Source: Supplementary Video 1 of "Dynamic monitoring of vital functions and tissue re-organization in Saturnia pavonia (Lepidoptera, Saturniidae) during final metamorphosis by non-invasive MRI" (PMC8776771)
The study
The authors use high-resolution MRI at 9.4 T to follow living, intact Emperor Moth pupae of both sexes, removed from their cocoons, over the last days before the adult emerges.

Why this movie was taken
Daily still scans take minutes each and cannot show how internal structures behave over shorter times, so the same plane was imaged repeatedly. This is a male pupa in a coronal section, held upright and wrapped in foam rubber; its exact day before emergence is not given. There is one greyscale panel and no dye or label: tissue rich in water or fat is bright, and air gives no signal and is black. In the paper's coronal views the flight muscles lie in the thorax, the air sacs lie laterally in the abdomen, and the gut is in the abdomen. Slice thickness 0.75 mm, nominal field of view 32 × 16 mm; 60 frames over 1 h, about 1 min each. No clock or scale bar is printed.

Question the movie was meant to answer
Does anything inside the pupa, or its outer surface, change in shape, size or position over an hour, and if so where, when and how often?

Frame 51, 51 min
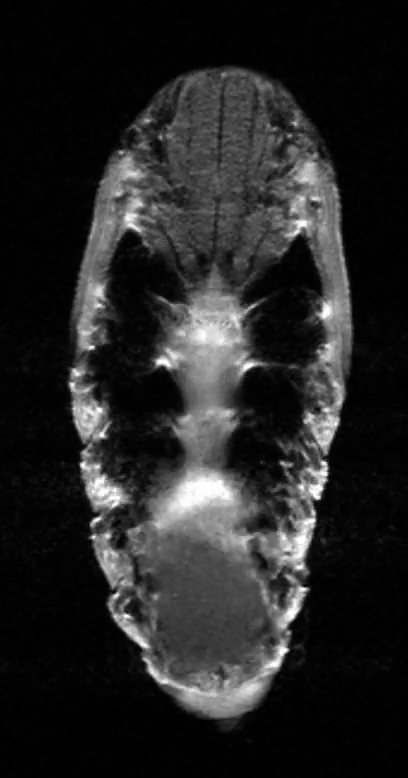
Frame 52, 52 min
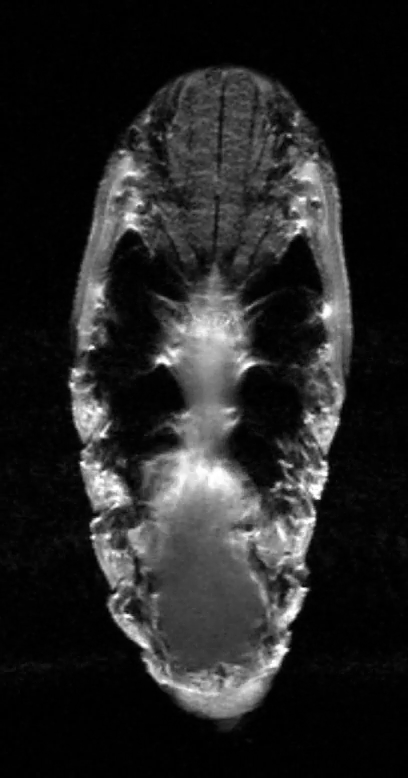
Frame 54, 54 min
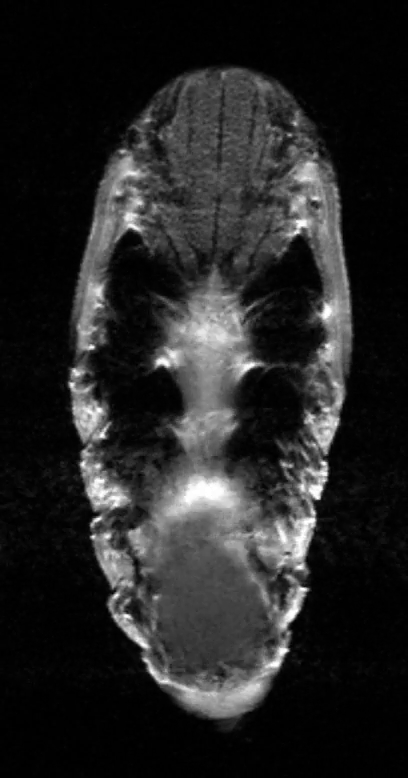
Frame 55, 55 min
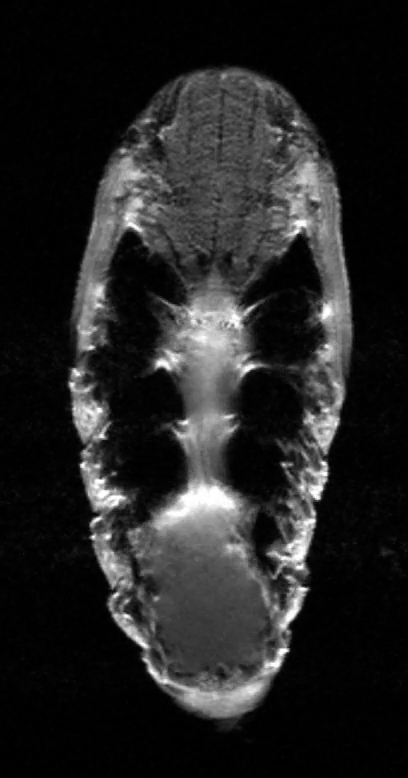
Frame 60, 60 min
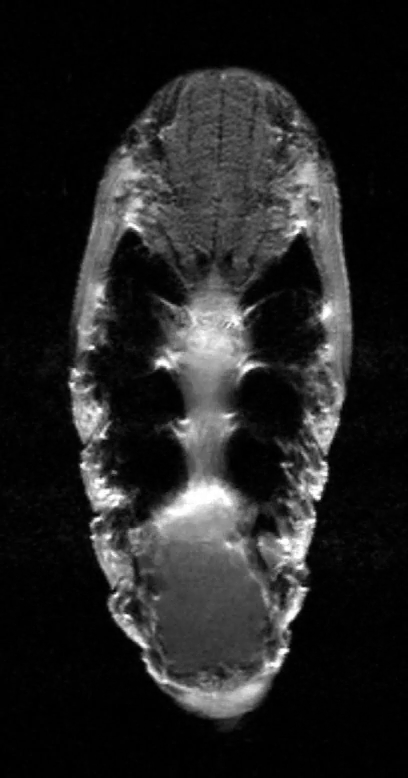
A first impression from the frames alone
After four reversible bouts, a fluid-bright region at the head end turns dark in the fifth and does not fully recover. Seen: bright tissue beside the front of the flight muscle thinned during each of the first four bouts and returned each time. At 50-51 min it gave way to a larger dark space and the tip lost signal. At 55-60 min, with the hind air sacs fully reset, only the rear part of that bright tissue had returned. Known: moths recover moulting fluid before emergence, and gas can replace it under the old cuticle. Inference: the scan may catch the moulting-fluid gap filling with gas, or a head or thoracic air sac opening for good. This is the only change not undone, so it may be a step towards emergence and not part of the cycle. A single event in one slice cannot exclude a small out-of-plane shift.

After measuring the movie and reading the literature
A fluid-bright pocket darkens suddenly in a pupa
In one living moth pupa, a bright, apparently fluid-filled pocket beside the flight muscle turned dark within one or two minutes around the start of one of five full internal breathing movements and stayed dark for the last six frames, perhaps because gas replaced the fluid under the old case.

Before a moth emerges it lies as a finished adult inside its old pupal case, separated from it by fluid that must be removed and replaced by gas. The source paper sees this as a decline in head and thorax water over days, and says the mechanism of the rapid exchange is not understood. This one-hour movie, published to show internal ventilation, may contain one step of that exchange. It is one event, in one animal and one slice, and no test here could show directly that gas replaced fluid.

A bright pocket beside the front of the flight muscle, on the right of the image, dims by about a fifth in each of the first four full bouts and returns to the same level every time: 118.7 +/- 0.4 at rest. In frame 50 it starts to fall, by frame 51 it has lost more than half its signal, and at frames 55-60 it stays at 52-56. The front tip also falls, from 69.7 to 47.2. Meanwhile the flight muscle is unchanged (72.0 and 72.0) and the mirror region drops only from 49.2 to 47.5. Late shifts are at most 0.16 px, though the thorax shows a tiny consistent step of up to 0.1 px. So this is not drift, rescaling or a gross shift of the animal.

The first reader's statement that the rear part came back is not supported: the slight rise is the size of the normal rebound on the other side, and front, middle and rear all stay low. The net loss of the front thorax about equals the loss in the pocket, but two patches on the same side gained signal, so some tissue did rearrange.

After the event the right side resembles the left, which was dark from the start. Figure 4A, apparently the same pupa and plane, shows both sides dark at rest; this is a visual match and its time is not given. My best reading is that one side of a fluid space under the case had already filled with gas and the other now filled. Tissue slipping out of the slice, or opening of a trachea or air sac, is not excluded.

No other movie can test it; the male # 2 clip in Video 5 is the same hour, looped. Replacement of fluid by air is stated in the paper. What I did not find in print is an abrupt, one-sided step around the start of a bout. One of five full bouts does not show that the bout caused it. Imaging several slices overnight and counting such steps against bouts would settle this.

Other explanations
1. Bright tissue (wing base, fat, appendage) or fluid slips out of the 0.75 mm slice and stays there (0.22). For: one slice; same-side gains of +4.3k and +5.8k and a 0.1 px step. Against: those gains are much smaller than the 78k loss; muscle and mirror side unchanged or nearly so; the tip changed as well. Not excluded. 
2. A trachea or thoracic air sac inside the adult opens or is cleared of liquid (0.18). For: the paper reports tracheal dilation in the thorax in each bout, and dark lines open in the muscle. Against: those reverse every bout, this does not, and the near-midline tip changes too. Not excluded. 
3. Whole-animal shift, scanner drift, display scaling or a splice (0.03). Against: muscle 72.0 and 72.0, background unchanged, shifts of at most 0.16 px after the event, sacs return to rest. 
4. A T2* effect of gas arriving beside the fluid without the fluid leaving (0.02). The sequence is spin-echo RARE, which limits this.

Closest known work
PMC8776771 (opened, the source; nearest): fluid withdrawn from sheaths and replaced by air over days, with ventilation shown separately. Left as new: one minutes-long, one-sided loss around the start of a bout, in one animal. 
PMC3061581 (passages read): MRI of Manduca pupae with air sacs compressing and inflating; the passages returned report no lasting fluid-to-gas change. 
PMC4900654 (abstract opening only): MRI of Manduca gut metamorphosis and air-sac expansion over days. 
PMC4736026 (abstract opening only): Drosophila airway gas-filling needs working muscles; a related liquid-to-gas step, in embryonic tracheae. 
PMC3673169 (abstract opening only): time-lapse X-ray CT of a chrysalis. 
Cited within the source, not opened: a Manduca ligature study of moulting-fluid resorption, Hall et al. on an air bubble moving into the puparial space in blow flies, and Iwata et al. on a Junonia wing video. The fly work, as the source describes it, is the closest analogue, and these unread papers may already show a step.

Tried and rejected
Whole-body shift (registration, muscle and mirror controls). Substantial recovery of the rear part (front/middle/rear split). Redistribution of the whole signal within the front thorax (gains far below the loss). Later recovery in Video 5 (matching frames showed a loop). A claim that the pocket leads the bout was not kept: total image signal already rises in frame 50 (11,519 against about 11,305), as it does in frame 13 before another bout, so the two may start within the same minute. A claim that bouts drive the draining was narrowed, because four earlier full bouts were fully reversed. One literature search for moulting-fluid resorption gave nothing closer.

